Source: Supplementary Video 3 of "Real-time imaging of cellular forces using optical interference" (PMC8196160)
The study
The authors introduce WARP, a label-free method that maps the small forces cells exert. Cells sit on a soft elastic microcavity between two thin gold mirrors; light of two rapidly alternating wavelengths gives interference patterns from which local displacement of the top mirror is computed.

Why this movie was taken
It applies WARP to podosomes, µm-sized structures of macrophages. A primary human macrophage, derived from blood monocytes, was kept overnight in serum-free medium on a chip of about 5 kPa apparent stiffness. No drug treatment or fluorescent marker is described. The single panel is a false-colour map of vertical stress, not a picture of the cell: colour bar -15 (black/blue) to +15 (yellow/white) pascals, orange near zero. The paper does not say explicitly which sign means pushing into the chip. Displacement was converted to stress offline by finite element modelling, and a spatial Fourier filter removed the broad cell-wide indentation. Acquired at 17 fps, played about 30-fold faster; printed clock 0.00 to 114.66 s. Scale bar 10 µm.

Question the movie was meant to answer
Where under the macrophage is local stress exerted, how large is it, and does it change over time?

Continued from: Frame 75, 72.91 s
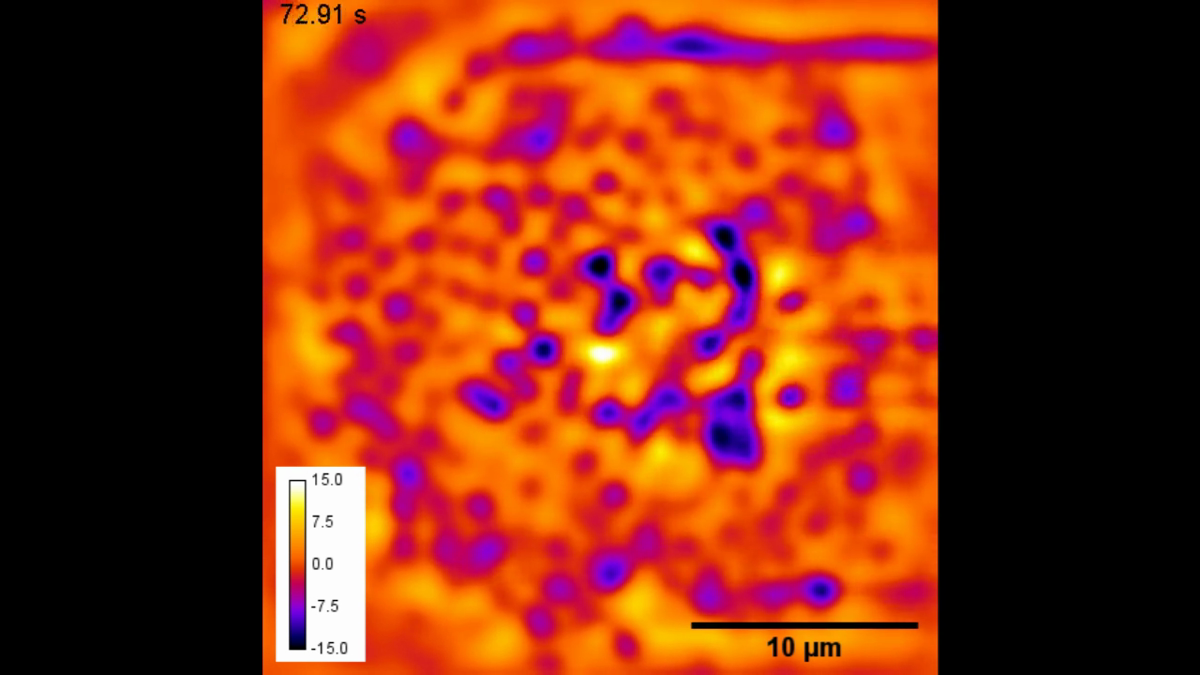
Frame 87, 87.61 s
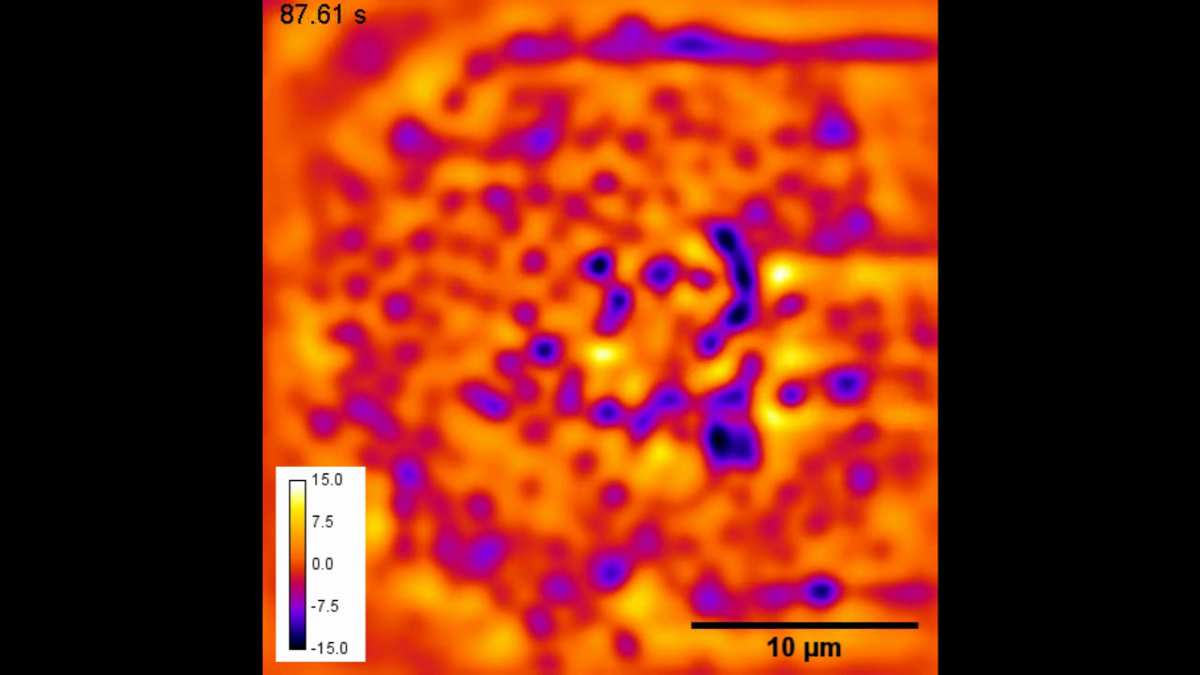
The macrophage begins to ease force in the centre of its network. The upper central focus leaves saturation late, reaching about -14 Pa, the lower falls from near -14.5 to about -12 Pa, and the strong positive patch below them starts to shrink. Pushing and pulling declining together fits falling actomyosin tension on linked podosome cores, though elastic or filter coupling remains possible. On the opposite side, which the straight strips do not reach, the remaining upper-flank focus fades from about -8 to -5 Pa and the outermost lower focus from -11 to -9 Pa, so the easing is cellular at least there.

The lower-edge patch eases at its upper end after 85 s, while its lower end deepens to nearly -15 Pa before levelling off. Force therefore falls at different times at neighbouring sites.

The lowest peak of the dominant chain returns to near -15 Pa by 75 s, drops to about -10.5 Pa by 80 s, and returns by 88 s, while the focus just below it does the opposite. Straight bands reaching the field edge switch at the same times, and both sites are almost steady relative to them. These jumps are misread fringes rather than podosomes alternating load.

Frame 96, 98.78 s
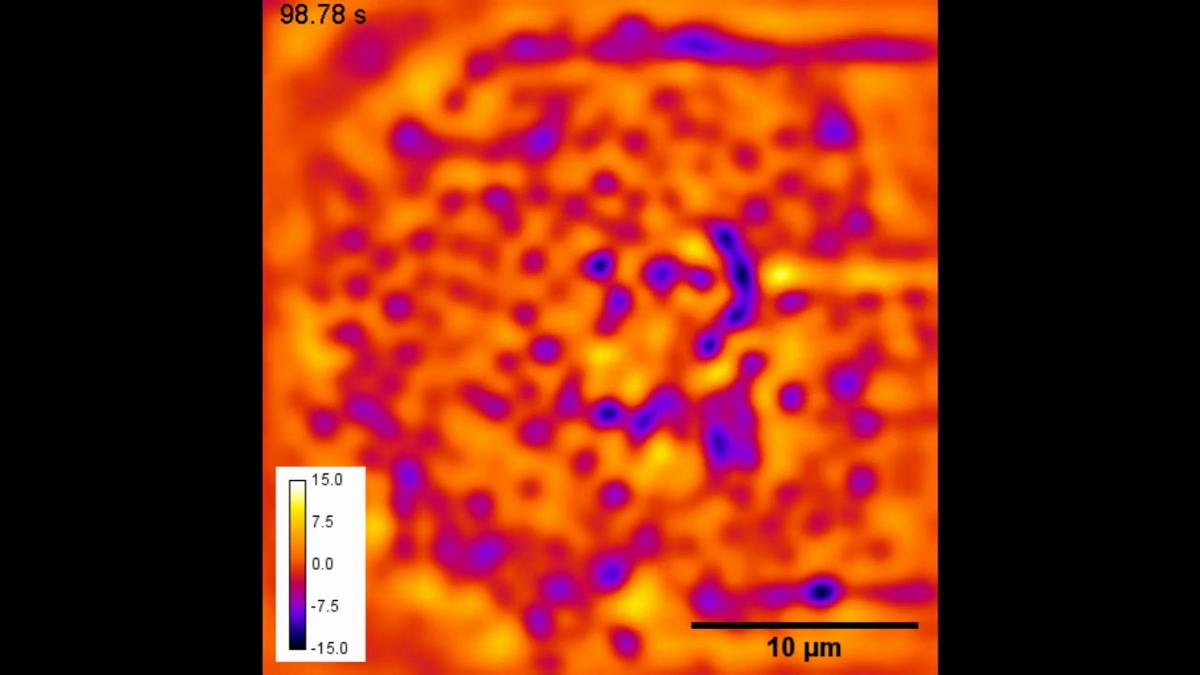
The macrophage now eases force across much of its network, not just the centre. On the side away from the straight bands, a focus that had stayed near -12 to -14 Pa since the start loses its load, falling to about -7.5 Pa, mostly between 93 and 99 s, and the outermost lower focus falls from -9 to -6 Pa. The two central foci weaken by 2-3 Pa and the positive patch below them keeps fading. In the dominant chain, the top and lowest peaks weaken gradually from about -14 to -12 Pa. Distant foci hold steady and the main lower-edge focus stays near -11 Pa, so this is not a map-wide drift. In other work, neighbouring podosomes fluctuate together in force and actin (PMC5062568), so actomyosin tension across linked cores has probably fallen while individual sites keep their own timing.

The lower-edge patch also unloads. Its lower end falls from near -15 to -12 Pa by 94.7 s and then to -10.5 Pa by 97 s. A straight positive band vanishes at the same step, but the drop at this end exceeds the change along its strip, so it is mostly cellular. The refilling of the patch's internal gap and the weakening of the outer focus follow the strip and probably are not.

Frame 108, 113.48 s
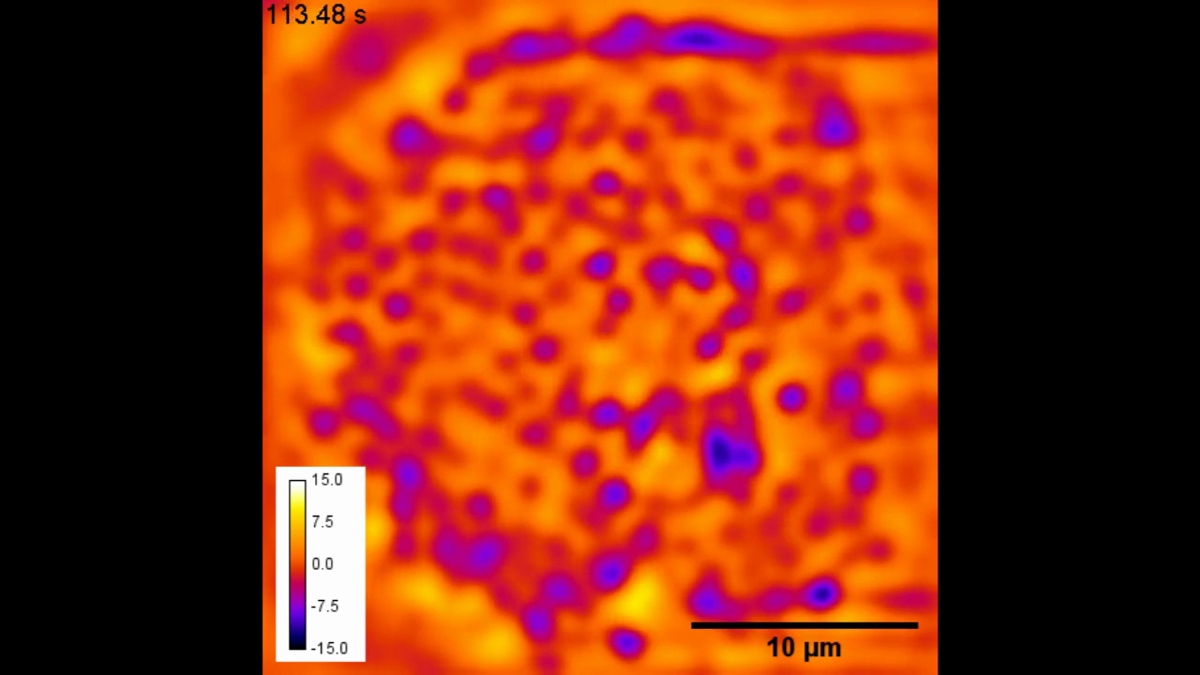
The macrophage keeps unloading most of its force network, while one site on its lower outer side holds its load. All peaks of the dominant chain weaken: the top one falls from about -12 to -7.5 Pa and the lowest from -11.5 to -5 Pa, while the middle peak stays near -12 Pa until about 106 s before easing to -8 Pa. The main lower-edge focus falls from roughly -11 to -8 Pa, and the central foci and nearby positive patches also fade.

A straight band disappears between 103.5 and 105.8 s, but it begins beyond the chain, whereas the chain's decline is confined to the chain and continues before and after. The unloading is therefore cellular. Most foci remain faintly visible in place, favouring lower actomyosin tension or weaker cores over complete podosome disassembly, although loss of some podosomes cannot be excluded.

The lower-edge patch's lower end stays at about -11 Pa, even deepening slightly, as the upper end fades and its internal gap reopens. One site holding while its neighbours fall argues against uniform relaxation, so individual sites probably retain local control of their core actin or tension.

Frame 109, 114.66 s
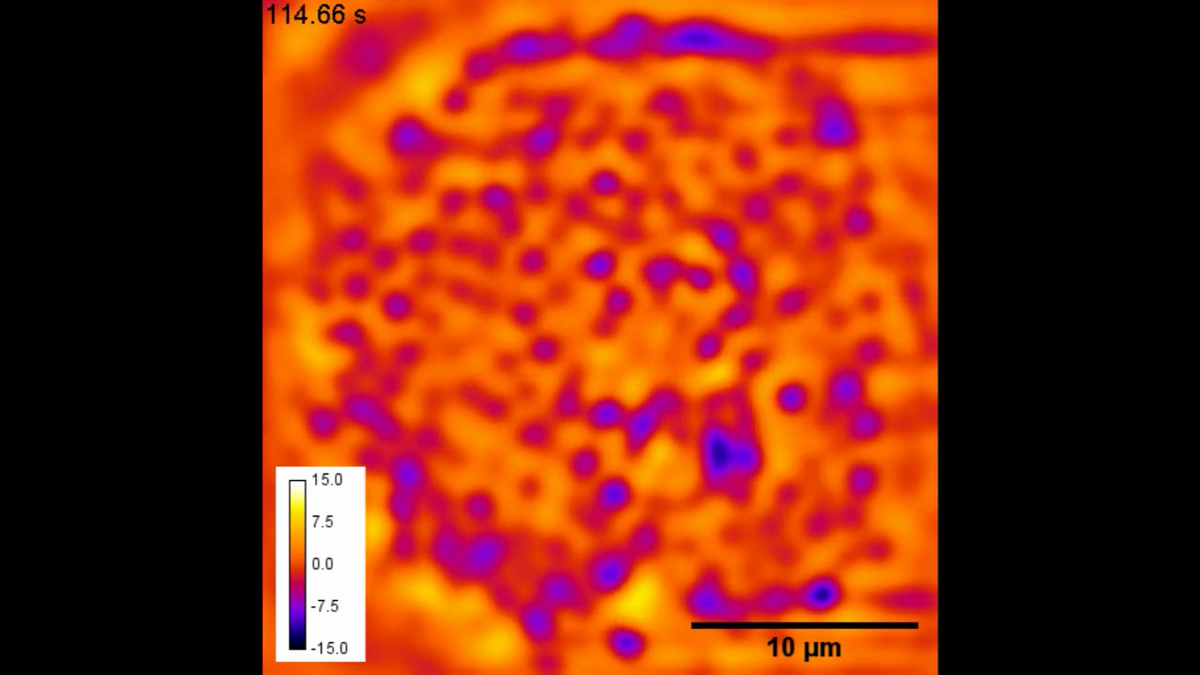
The macrophage holds its force pattern essentially unchanged over this last 1.2 s. The lower-edge site stays near -11 Pa, the weakened dominant chain between about -5 and -8 Pa, and no focus appears, disappears or changes by more than 1 Pa. This stillness fits the changes seen on the side free of straight bands, which took roughly 10-50 s, a pace suited to core actin turnover and actomyosin tension. It also fits the reading of the abrupt steps near the bands as analysis errors.

The recording ends with the chain and central foci weak but still in place. The macrophage has therefore probably turned down force within persisting podosomes there rather than dismantled them, though without an actin marker their identity stays inferred. Whether they would reload is unknown, so a regular period is not established.

The filter removes the broad cell-wide indentation, so the map shows only that local stress fell, not that the whole cell pushes less.

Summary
The macrophage loads its soft support through small, closely spaced sites, probably podosomes: in other work, compressed actin cores push down while adhesion rings tied to them by actin cables pull up (PMC9253342). At 0 s, negative foci and adjacent positive patches form a network 10-12 µm across. Each site then mostly rises and falls once, slowly and at a nearly fixed position. The upper flank is strongest first, until about 32 s; its outermost focus is near -4.5 Pa by 53 s. Two lower-edge foci peak at 45-55 s, a central focus and the lower outer side at about 65-85 s. The dominant chain builds from at least two sites, one loading before 17 s and the next after 29 s. From about 88 s stress falls across the chain and centre; at 114.66 s only the lower outer site remains near -11 Pa.

Abrupt steps, the clearest at 33, 53-56, 70-78 and 85-88 s, lie in straight strips that begin at the network and reach the field edge. They match the fringe misreadings described for the study's fibroblast movie, so I do not read them as podosomes exchanging force.

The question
The movie answers this partly. It locates local stress in foci about 1-2 µm wide within an irregular network, with positive patches beside them (0 s). Strong foci reach about -10 to -15 Pa, and some saturate the scale (34.69 and 56.45 s), so their peaks are minimum magnitudes. Stress clearly changes over roughly 10-50 s: compare 0, 56.45 and 114.66 s. Weak distant foci vary by only 1-2 Pa and resemble fixed spots in cell-free areas of the fibroblast movie, so they are probably background. The map does not show the cell edge, actin or which sign means pushing, and the filter may create opposite-signed flanks. Podosome identity, total cell force and a regular period remain unproven. In other work macrophage podosome actin peaks about three times in ten minutes (PMC5802837), so 115 s would not cover one cycle.

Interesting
1. Peak force passes across the network, from the upper flank through the lower edge to the centre and lower outer side. The macrophage may be turning over podosomes directionally, or a wave of tension may be crossing the cluster. I am fairly sure of the shift, unsure of its cause. Test: combine WARP with actin and vinculin imaging, and track the cell edge.

2. The forces are small. A single focus sums to roughly 10-20 pN and the whole dominant chain to about 100 pN (42.92 s), against about 2.5 nN for one macrophage podosome on a Formvar membrane (PMC5802837). Clipping and filtering hide some force, but podosomes may also push less on a soft chip. Confidence is moderate. Test: unfiltered maps on chips of several stiffnesses.

3. A strong positive patch among the central foci holds until about 75 s, then shrinks to about 5 Pa by the end as they weaken. The foci may share a contractile anchor. Confidence is moderate to low, because filtering or elastic rebound could couple them. Test: vary the filter, simulate known loads and inhibit myosin.

